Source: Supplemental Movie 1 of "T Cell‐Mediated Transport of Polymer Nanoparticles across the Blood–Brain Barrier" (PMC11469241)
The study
The authors couple polymer nanoparticles to the surface of activated effector/memory CD4+ helper T cells and test how these cells behave at models of the mouse blood-brain barrier and in mice.

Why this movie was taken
It belongs to live imaging of T cells on a monolayer of primary mouse brain microvascular endothelial cells, stimulated with TNF-alpha, under flow. Flow is low (0.2 dyne/cm2) for a 5 min accumulation period, then raised to 1.5 dyne/cm2. T cells and endothelium are seen in transmitted light (the paper says differential interference contrast), without a fluorescent label. Green is epifluorescence from BODIPY-labelled, PEG-coated polystyrene nanoparticles, 200 nm wide. Single panel, one frame every 10 s, clock in min:sec from 00:00 to 25:10. Scale bar 30 µm. The white arrow gives flow direction (leftward); a yellow arrow in the last frame is not explained.

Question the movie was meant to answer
How do nanoparticle-carrying T cells interact with the endothelial monolayer under flow, and where do the nanoparticles go over time?

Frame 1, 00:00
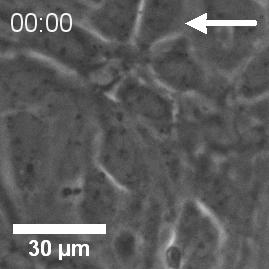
The endothelium here is a model of the inflamed blood-brain barrier: primary mouse brain microvascular cells grown into a monolayer and now waiting for T cells. The cells lie flat and closely apposed, with thin ridges, probably raised or overlapping margins, tracing parts of their borders, and I see no obvious gap between them. In brain endothelium such borders are sealed by tight and adherens junctions. TNF-alpha is known to make these cells raise ICAM-1 and VCAM-1, though nothing here reports those molecules.

From other work on this barrier, T cells arrest firmly through both LFA-1 on ICAM-1 and alpha4beta1-integrin on VCAM-1. They then polarize and crawl against the flow, which depends on ICAM-1 and ICAM-2, until they find a rare site that lets them cross between or through endothelial cells (PMC8121105). Low shear lets them accumulate; the later rise to 1.5 dyne/cm2 tests which bonds hold.

The experiment asks whether a T cell with 200 nm particles coupled to its surface can still do this, and whether the cargo stays on, shifts to one end, is shed, or passes to the endothelium. At time zero no T cell is recognizable on the monolayer and no BODIPY particle signal is visible, so this is the baseline: the few small dark bodies are probably endothelial vacuoles or debris.

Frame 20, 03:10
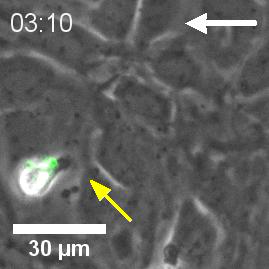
The inflamed endothelium has begun to capture T cells, and one nanoparticle-carrying cell now appears to be gripping it. Many others only pass: a particle signal smeared by motion at 01:00, then round, bright cells at 01:20, 01:40, 01:50 and 02:40, none still in the same place at the next view. These probably drifted past or made short-lived bonds, although the clock still falls within the low-shear period if it starts with accumulation.

The retained cell seems to have touched down at about 03:00. Its BODIPY signal appears then, almost exactly where it sits at 03:10, while the transmitted-light view of 03:00 shows no body there; the cell probably arrived between the two exposures. About ten seconds later it is already losing its round shape. Its body remains tall and bright, but a thin, dark process extends upstream over the endothelium. This is probably an actin-driven lamellipod and could be the start of crawling against flow, which in human T cells needs ICAM-1 and is not supported by VCAM-1 alone (PMC10204262). It could also be an early probe beneath the endothelium; one view cannot decide.

BODIPY particles stay on the cell, gathered along one side and brightest at the base of the process, with none visible within it. The cargo has therefore not prevented attachment or polarization.

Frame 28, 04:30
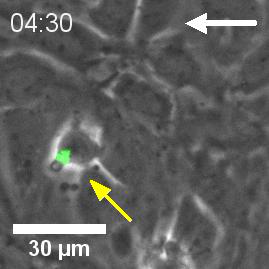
The captured T cell has gone from a round, arrested body to a flattened, strongly polarized one. Its tall, bright body drains into the upstream process, most abruptly between 03:40 and 04:00, until a broad, dark front remains with a small round knob trailing behind. Front and rear have both moved roughly 10 µm upstream, so the cell is translocating, not just spreading. This probably combines actin-driven protrusion at integrin-anchored contacts in front with actomyosin contraction behind.

The BODIPY particles, at first spread over the body, have condensed into one compact cluster beside the rear knob, probably the uropod. Rearward cortical flow could sweep surface-coupled particles there; uptake into the rear cytoplasm is not excluded.

The front now meets the ridged endothelial margin. Loss of brightness could mean the cell is slipping beneath the endothelium, but flattening on top would also darken it, and bright edges still outline it, so I would not call diapedesis yet.

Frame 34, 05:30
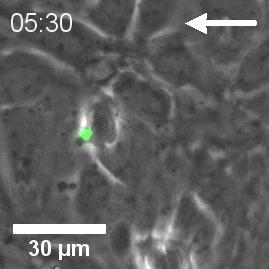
The T cell keeps translocating and now turns, heading obliquely upstream and across the flow. Its particle cluster and rear knob advance together by about 10 µm, at a fairly steady pace. The front is broad and rounded until about 05:00, then the body narrows and lengthens toward the junction-like meeting point of neighbouring endothelial margins, as if protrusion had been redirected.

The endothelial ridge beside the cell looked interrupted where the T cell lay against it; by 05:10 it runs continuously up to the cell's rear. The T cell may have pressed into this margin, or slipped under it and let it close behind. Bright edges still frame its dark body, so crawling on top remains possible.

If the clock starts with accumulation, shear rose at about 05:00, and adhesion held, probably through LFA-1. A free, bright cell passes at 04:50 and none after it by 05:30, which fits the end of the T cell infusion. The BODIPY particles also stayed, tightly packed at the rear.

A second T cell has arrested at the edge of view. Its ruffled, bright-edged front spreads in across the flow, with no particles visible on the part in view.

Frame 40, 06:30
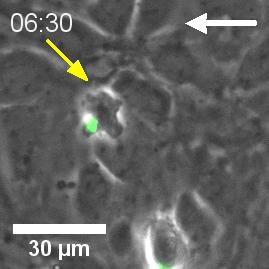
The T cell has stopped travelling and is probing in several directions, probably the start of diapedesis. Its body first rounds into a smooth, bright-edged oval at 05:40 to 05:50. From 06:00 the outline breaks up, and by 06:20 dark lobes push out on several sides, including a rounded, ring-like one on the downstream side that has changed shape ten seconds later. The authors' unexplained arrow, which pointed at this cell's path from 03:10 to 05:20, returns at 06:20 at a new angle, perhaps marking this step.

Dark, low lobes fit actin-driven protrusions spreading beneath the endothelium; by electron microscopy, T cells send many protrusions into and across this endothelium before the nucleus crosses (PMC8121105). Ruffling or blebbing on top could look similar, and bright edges persist around much of the body, so crossing is probably incomplete.

The BODIPY cluster shifts only about 4 µm toward the body and stays beside the bright rear knob, outside the lobes. Bulky cargo may enter last.

The second T cell, already spreading at the edge of view, now crawls farther in across the flow. Its body rounds into a bright-rimmed oval, and BODIPY particles appear at its trailing end, the last part to enter view.

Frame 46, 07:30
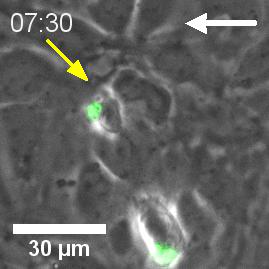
The first T cell pulls in its exploratory lobes and becomes compact without leaving the site. The dark protrusions are lost by about 06:50 to 07:00, leaving a smaller, dark oval beside the endothelial ridge. This could be diapedesis under way, with part of the body slipping below the endothelium and out of contrast. Retraction after failed probing would look similar, and no flattened body is clearly visible beyond the ridge, so crossing remains unproven.

The BODIPY cluster shifts about 5 µm along the cell's downstream side, briefly loosens into clumps around 07:20, then gathers again. The bright knob now lies on its other side, so the rear has probably been remodelled while keeping its cargo. I see no particles left on the endothelium.

The second T cell crawls farther into view, across the flow and slightly downstream, with a ruffled front and tall, bright sides that fit crawling on top. Its particles trail at the rear, supporting rearward transport as a shared consequence of polarization.

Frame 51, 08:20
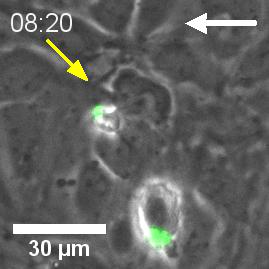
The first T cell is probably pushing its body through or beneath the endothelium while its particle-bearing rear lags above. It stays a smooth, dark oval until about 07:50. The visible body then shrinks quickly, leaving by 08:20 a small, bright, irregular remnant beside the BODIPY cluster, which has moved barely 1 to 2 µm.

As the body shrinks, the bright margin along its upstream side disappears, and faint dark lobes change shape in the endothelium just beyond. This favours diapedesis over simple retraction, though a contracting cell on top could also turn compact and bright. That margin, which I took for endothelial ridge, may partly have been the T cell's own edge.

If this is crossing, the cargo is still outside at the last step, and whether it can follow is unresolved.

The second T cell advances about 5 µm across the flow with a broad, rounded front. It remains tall and bright-rimmed, so it is still on top, its particles near the rear ahead of a short tail.

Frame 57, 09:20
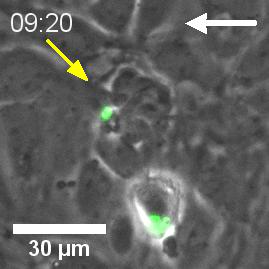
The first T cell has now lost nearly all of its body above the endothelium, which strengthens the case for diapedesis. Its bright remnant collapses fastest between 08:20 and 08:50, leaving a small bright point and a few dark fragments by 09:20. Just upstream, faint arcs and dark lobes keep changing shape over a widening area, probably the flattened T cell spreading beneath the endothelium; endothelial ruffling is a less likely explanation.

The BODIPY cluster moves only 2 to 3 µm toward this site and remains compact, apart from briefly separating into two clumps at 09:10. Its apparent size fluctuates, so I would not infer shedding. It probably marks the uropod still held at the crossing point, but whether the particles lie above or below the endothelium is not resolved.

The second T cell stays on top, its broad front ruffling at 08:40 to 09:10 as it nears an endothelial margin. The front gains only 2 to 3 µm while the particle-bearing rear catches up by about 4 µm, shortening the cell.

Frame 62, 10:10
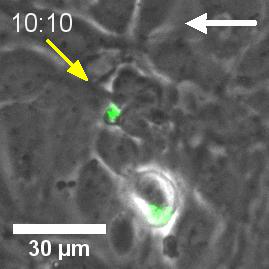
The first T cell is still drawing in its rear, with the cargo attached, toward the site where its body disappeared. The bright remnant beside the BODIPY cluster lingers until about 10:00 and is almost gone at 10:10, while a small dark ring of cell material next to it shrinks and darkens without disappearing. The cluster moves about 2 µm upstream and stays compact. Loss of the bright rim could mean that the uropod is flattening or sinking into the monolayer, but the remaining dark material leaves the crossing incomplete, and the particles' depth is unresolved.

Beyond it, dark lobes continue to remodel and reach farther upstream, fitting a T cell spreading beneath the endothelium. A thin bright line now links the crossing site to the last bright fragment, possibly an endothelial margin closing behind the cell, or the hidden cell's edge.

The second T cell remains on top and compacts: its particle-bearing rear gains about 3 µm, its front only 1 to 2. From 09:50 a small, irregular process appears at the front near the endothelial margin, perhaps probing it.

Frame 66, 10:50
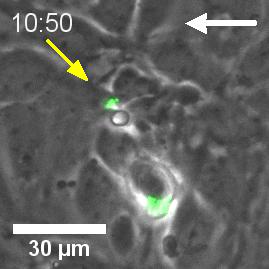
The first T cell is still remodelling its rear above the monolayer. The small ring beside the BODIPY cluster swells, stretches into a dark, two-lobed body by 10:30, then becomes a smooth, bright sphere about 6 µm wide at 10:50. This is probably a uropod bleb, pushed out by actomyosin pressure as the remaining cytoplasm is squeezed toward the crossing point; its bright, round form suggests that it lies above the endothelium.

The particle cluster is displaced as the bleb forms. It moves about 5 µm across the flow by 10:30, separating into two clumps, then gathers and slips back by 1 to 2 µm. It now sits beside the bleb, still apparently attached. Farther upstream, a dark, bright-edged lobe emerges by 10:40, some 25 µm from the cargo, fitting further spreading beneath the endothelium.

The second T cell flattens as its halo dims and its front broadens and advances toward the endothelial margin. Its particle-bearing rear follows by 2 to 3 µm; diapedesis is not yet evident.

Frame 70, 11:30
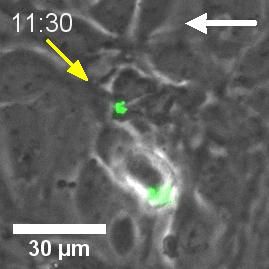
The first T cell resorbs its rear bleb and draws the last visible cytoplasm toward the probable crossing site. The bright sphere dims and divides into two smaller bodies by 11:00, shrinks to a dark knob by 11:20 and is nearly gone at 11:30. This gradual loss fits actomyosin-driven retraction into the hidden body better than detachment in the flow, though loss of a small fragment is possible.

As this membrane deforms, the BODIPY cargo loosens into separate clumps at 11:00 to 11:10, then gathers tightly about 3 µm upstream, at the edge of the bleb's former site. The particles thus follow the rear, probably still attached; none is clearly left behind, but their depth remains unresolved.

Farther upstream, the dark lobe loses its bright outline between 11:10 and 11:20, either flattening beneath the endothelium or retracting.

The second T cell advances about 3 µm but narrows and regains a bright rim, so its earlier flattening was transient. It is still on top, cargo at its rear.

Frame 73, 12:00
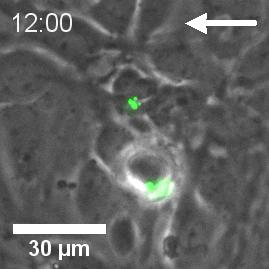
The first T cell has apparently completed its crossing and is probably pulling its rear along beneath the endothelium. The last dark knob is gone, and the BODIPY cluster moves about 4 to 5 µm upstream, fastest before 11:50, with no cell body above it. The authors' arrow, in place since 06:20, disappears after 11:30 as the knob is lost, which would fit their marking the crossing itself. Motion against flow suggests that the cluster is still tied to the hidden cell rather than lying loose on the surface. The cargo follows a thin bright line whose near part disappears as it advances, so that line may be a fold or edge of the hidden cell being reeled in, or an endothelial margin.

The particles now resolve as distinct clumps that travel together, with none clearly left behind. Their sharper outline could mean that they have settled into the focal plane, but depth is not measured.

The second T cell rounds up: its elongated dark body shortens, its upstream rim dims, and its particle-bearing rear gains about 2 µm. A dark lobe becomes clearer ahead of it, perhaps a low probe, but its tall body remains on top.

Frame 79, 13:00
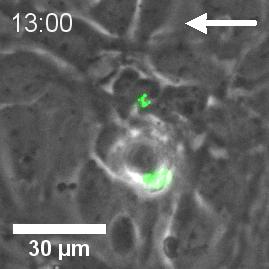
The first T cell probably keeps hauling its rear along beneath the endothelium. Its BODIPY cluster creeps about 3 µm upstream, more slowly than before, and is still not accompanied by a visible cell body above the monolayer. The individual clumps rearrange from a compact group into an open, curved one but stay together, as expected if they share a deforming patch of membrane; clumping inside a vesicle is also possible. A dark, rounded lobe now borders the cargo, perhaps the hidden cell body, and the thin bright line beside it has nearly vanished.

The second T cell switches from rounding up to ruffling at its front. A dark furrow with a bright fold opens along its upstream side by 12:20 and closes by 12:30; bright, irregular patches then build up ahead of the body, while the small dark lobe there narrows. This probably reflects actin-driven membrane folding against the endothelial margin, not clear entry. Its tall rear remains on top, and its particles advance about 2 to 3 µm toward the front.

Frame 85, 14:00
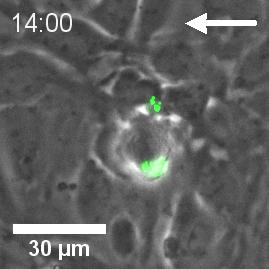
The second T cell resumes forward movement, probably pairing actin-driven advance at the front with contraction at the rear. Its dark center and BODIPY-laden rear both shift about 4 to 5 µm across the flow, so the whole body translocates. The ruffled front organizes into a broad arc and, by 13:50 to 14:00, bears bright folds close to the first cell's cargo. The body looks broader and less haloed on some sides, perhaps flattening, but its bright rear remains above the endothelium and entry is not shown.

A separate bright knob arises by 13:20 beside the first cell's dark lobes, upstream of this front, and holds its place while the front advances. It probably belongs to the first cell or the endothelium over it.

The first cell's particle cluster moves about 4 µm, mainly upstream and slightly toward the second cell, mostly after 13:20. It narrows at 13:40, then opens into a few clumps that stay together. The dark lobes beside it merge into a broader area, consistent with the hidden cell reshaping beneath the endothelium and dragging its rear. The newcomer's front could be pushing the cluster by 14:00, but the movement begins before they meet closely. I see no particle exchange.

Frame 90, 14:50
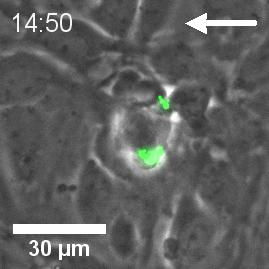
The second T cell keeps advancing, now pressing its front against the site occupied by the first. Its BODIPY-laden rear gains about 3 to 4 µm, its front roughly 2, so the body shortens. Between 14:20 and 14:40 the bright folds along its leading arc flatten and fade, leaving a smoother front. This probably reflects a switch from ruffling to spreading, or a low probe at the margin. Its rear stays tall and haloed, so entry is still not shown.

The first cell's particle cluster moves about 3 µm upstream, tightening into a short band. It now sits at a waist between two dark, rounded lobes, the upstream one becoming better outlined from 14:10. A bright wedge forms on one side of this waist, and the bright knob lies on the other, unmoved although the newcomer now reaches it. The pair could be endothelial margins flanking the neck of one hidden cell that shifts its cytoplasm upstream past its cargo, or simply endothelial folds. The two cells' particles remain separate.

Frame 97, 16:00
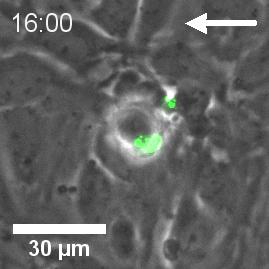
The second T cell pulls itself together at the margin instead of entering. Its BODIPY-laden rear gains about 4 µm, but its dark center only about 2, so the body shortens and rounds. The bright edge on its upstream flank fades after 15:20, and by 15:40 a broad halo surrounds a smaller, round center. This probably reflects actomyosin contraction as the cell grows taller, so last interval's smoothing of the front was not the start of entry. A double bright arc at the front around 15:10 to 15:20 blurs into this halo, suggesting a fold taken back into the body.

The bright knob stays where it arose, between the newcomer and the first cell's cargo, and at 16:00 opens into a small ring with a bright fold. It does not move with the second cell, so it is probably a small bleb or fold of the first cell or of the endothelium.

The first cell's cargo creeps about 2 µm upstream, staying together beside a growing bright wedge. This fits slow dragging by the hidden cell, although the newcomer may also be pressing on the site. I see no particle exchange.

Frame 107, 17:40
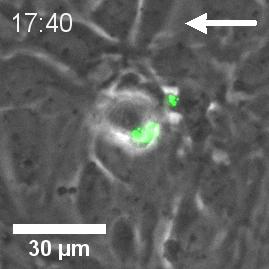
The second T cell ends its pause and resumes crawling, now turning slightly downstream as well as across the flow. Its dark center shifts about 4 µm and its BODIPY-laden rear follows by 3 to 4 µm. The round body widens into an oval, while its front gains only about 2 µm, overlapping or compressing the dark lobe ahead. This probably reflects renewed actin-driven spreading along the margin; the bright halo keeps it above the endothelium, with no sign of entry. Its particles bend into a crescent around the rear and upstream side, opposite the new heading, as expected if they ride with the polarized rear cortex.

The small ring beside the first cell's cargo closes into a solid, bright knob by 16:50 and stays put as the second cell moves away. This again ties it to the first cell or the endothelium.

The first cell's cargo moves only about 1 µm, suggesting that dragging has nearly stalled. The two particle groups remain separate.

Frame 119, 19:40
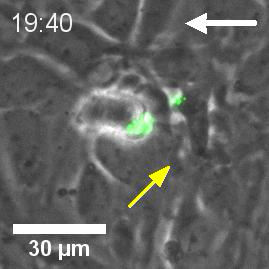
The second T cell breaks away from the margin it was pressing and polarizes downstream, probably by redirecting actin-driven protrusion rather than entering. It changes little until 18:40. A ruffled front then spreads, and by 19:40 the body is a long oval whose leading edge has gained roughly 6 to 7 µm. Its BODIPY-laden rear moves only about 3 µm, mostly across the flow, so the cell is stretching more than translocating. Integrin bonds probably still anchor the rear; shear could bias the heading, but active ruffles argue against passive drag. Its continuous bright rim keeps it above the endothelium.

Upstream, the scattered dark lobes resolve into one elongated, bright-edged body from about 19:00, probably the first T cell repolarizing beneath the endothelium. The authors' arrow returns at 19:40, pointing toward this region, perhaps marking movement of the hidden cell. Its cargo creeps only 1 to 2 µm upstream, with a few specks at its leading side, and stays separate from the newcomer's. The nearby knob still holds its place.

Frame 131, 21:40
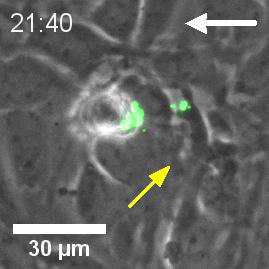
The first T cell, probably beneath the endothelium, resumes crawling and now heads mainly across the flow. From 20:00 a dark lobe grows from the end of its elongated body farthest from the cargo, reaching roughly 8 µm farther by 21:40, while the rest bends into a bright-edged band. Its BODIPY cluster follows by about 2 to 3 µm, mostly after 20:40, and separates into a main clump with smaller satellites. This ends the near-stall and supports cargo still tied to the rear. The neighbouring knob dims and flattens, so it may be first-cell membrane being retracted, or an endothelial fold relaxing.

The second T cell stops stretching and shortens. Its particle-laden rear gains about 3 to 4 µm, downstream and across the flow, while its ruffled front gains only about 2, most of it after 21:00; probably actomyosin contraction is releasing the rear. It remains bright-rimmed and on top. By 21:20 one particle speck lies behind the rear and stays put as the cell advances: possibly shed onto the endothelium, or held on a membrane tether.

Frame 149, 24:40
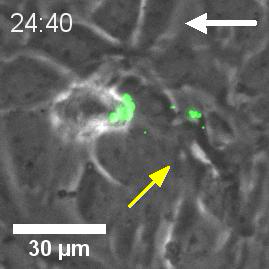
Both T cells keep crawling and each now appears to leave a little cargo behind. The first cell, probably beneath the endothelium, narrows and slides upstream and across the flow. The dark arm on the trailing side of its cargo shrinks, mostly after 23:40, and is gone by 24:40, probably pulled in by actomyosin contraction. The main BODIPY clump follows by about 4 to 5 µm and a leading speck runs farther, but one satellite does not move at all during these three minutes, and the main clump is now about 7 µm ahead of it. It may be shed beneath or onto the endothelium, or held on a retraction fiber. A bright wedge grows beside the body from about 22:40, perhaps a thickened cell edge or an endothelial fold.

The second cell translocates downstream: its ruffled front gains about 5 µm, its particle-laden rear about 4. It stays bright-rimmed and on top. Its lone speck has not moved for over three minutes while the rear withdraws, which favours deposition over a short tether. Most cargo still travels with each cell.

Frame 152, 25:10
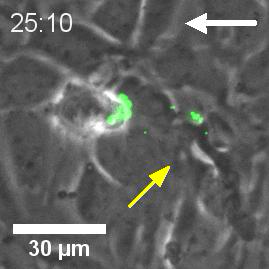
The second T cell pauses its advance and spreads while its rear catches up. Its BODIPY crescent shifts about 1 µm downstream and thins along the rear membrane, while the front gains almost nothing and the dark interior widens within an uneven rim. This probably reflects a body flattening slightly as the cortex contracts behind it. The cell is still bright-edged and on top, with no diapedesis shown by the end.

The first T cell, probably beneath the endothelium, keeps crawling mainly across the flow and slightly upstream. Its main particle clump moves about 1 µm and the leading speck about 2, while a dark band ahead becomes more continuous, probably the cell body extending. The satellite behind stays put, as does the second cell's lone speck, which supports deposition.

The movie thus suggests that loaded T cells can crawl and that one of the two probably crosses, with most cargo following the rear and one small speck or clump left behind each cell. Whether that cargo lies below the endothelium remains unmeasured.

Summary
TNF-alpha-stimulated brain endothelium captured a nanoparticle-carrying T cell at about 03:00, after many others had passed. The cell polarized within about ten seconds and crawled upstream at roughly 10 µm/min (04:00–05:30), and its BODIPY particles gathered at the rear, probably carried by rearward cortical flow. The last free cell passes at 04:50, which fits infusion ending and shear rising at about 05:00; adhesion held. By 05:30 the cell was turning across the flow. Around 06:20 it stopped and pushed out dark lobes. Between 07:50 and 09:20 its bright body vanished beside the cargo while dark lobes spread upstream, which is probably diapedesis. A rear bleb swelled at 10:50 and was nearly gone by 11:30; the cargo then moved upstream with no tall body above it, probably pulled by the cell beneath the endothelium, at 3 to 4 µm/min until 16:00. This motion nearly stalled by 17:40 and resumed across the flow after 20:00.

A second loaded T cell, at the edge of view from about 04:00, crawled toward the same site and pressed against it at about 14:00–16:00. It then repolarized downstream after 18:40. It stayed bright-rimmed and on top throughout. By the end, one small group of particles lay stationary behind each cell.

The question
The movie answers this partly. Loaded T cells can arrest, polarize and crawl under flow, and most particles stay with the cell, collected at its rear (07:30, 11:30, 16:00, 25:10). One cell probably crosses: its body disappears between 07:50 and 09:20, and its cargo later travels against the flow without a tall cell above it (12:00 onward). The authors' arrow stands over this cell from 06:20 to 11:30, which would fit their marking a crossing. Crossing is inferred from lost brightness and dark, flattened lobes. In the study's Movie 3, which shows no particle signal, a T cell also turns dark and lobed and then regains its halo, so lobes alone do not prove it; the lasting loss of the body is the stronger sign. The depth of the particles is not measured, so delivery beneath the endothelium is not proven. A little cargo is apparently shed late (21:20–25:10). Cargo need not follow every cell: in the study's Movie 2 a whole cluster stays fixed for about 12 minutes after its cell's bright body vanishes. With two cells and no unmodified T cells in this movie, it cannot show whether the cargo slows or impairs crossing.

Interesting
1. The first cell's rear lagged, then formed a bleb beside the cargo (10:30–11:30). Bulky particles might hinder the uropod's passage, or blebbing may be normal at this step. I am fairly sure of the bleb, unsure of the cause. Test: compare unloaded cells and different particle sizes, with a membrane dye and myosin inhibition.

2. The second cell pressed on the first cell's probable subendothelial site, then left without entering (14:00–19:40). The site may attract T cells yet have resealed, or the second cell may simply have been poor at crossing. Confidence is low, from one pair. Test: label VE-cadherin or claudin-5 and map repeated crossings.

3. One isolated speck or small clump stayed put behind each cell (from about 21:20 for the second cell and 21:40 for the first). They could be detached particles, membrane left on retraction fibers, or particles taken up by endothelium. I am fairly sure they are stationary, unsure where they lie. Test: confocal stacks with T cell membrane and endothelial labels, then electron microscopy.

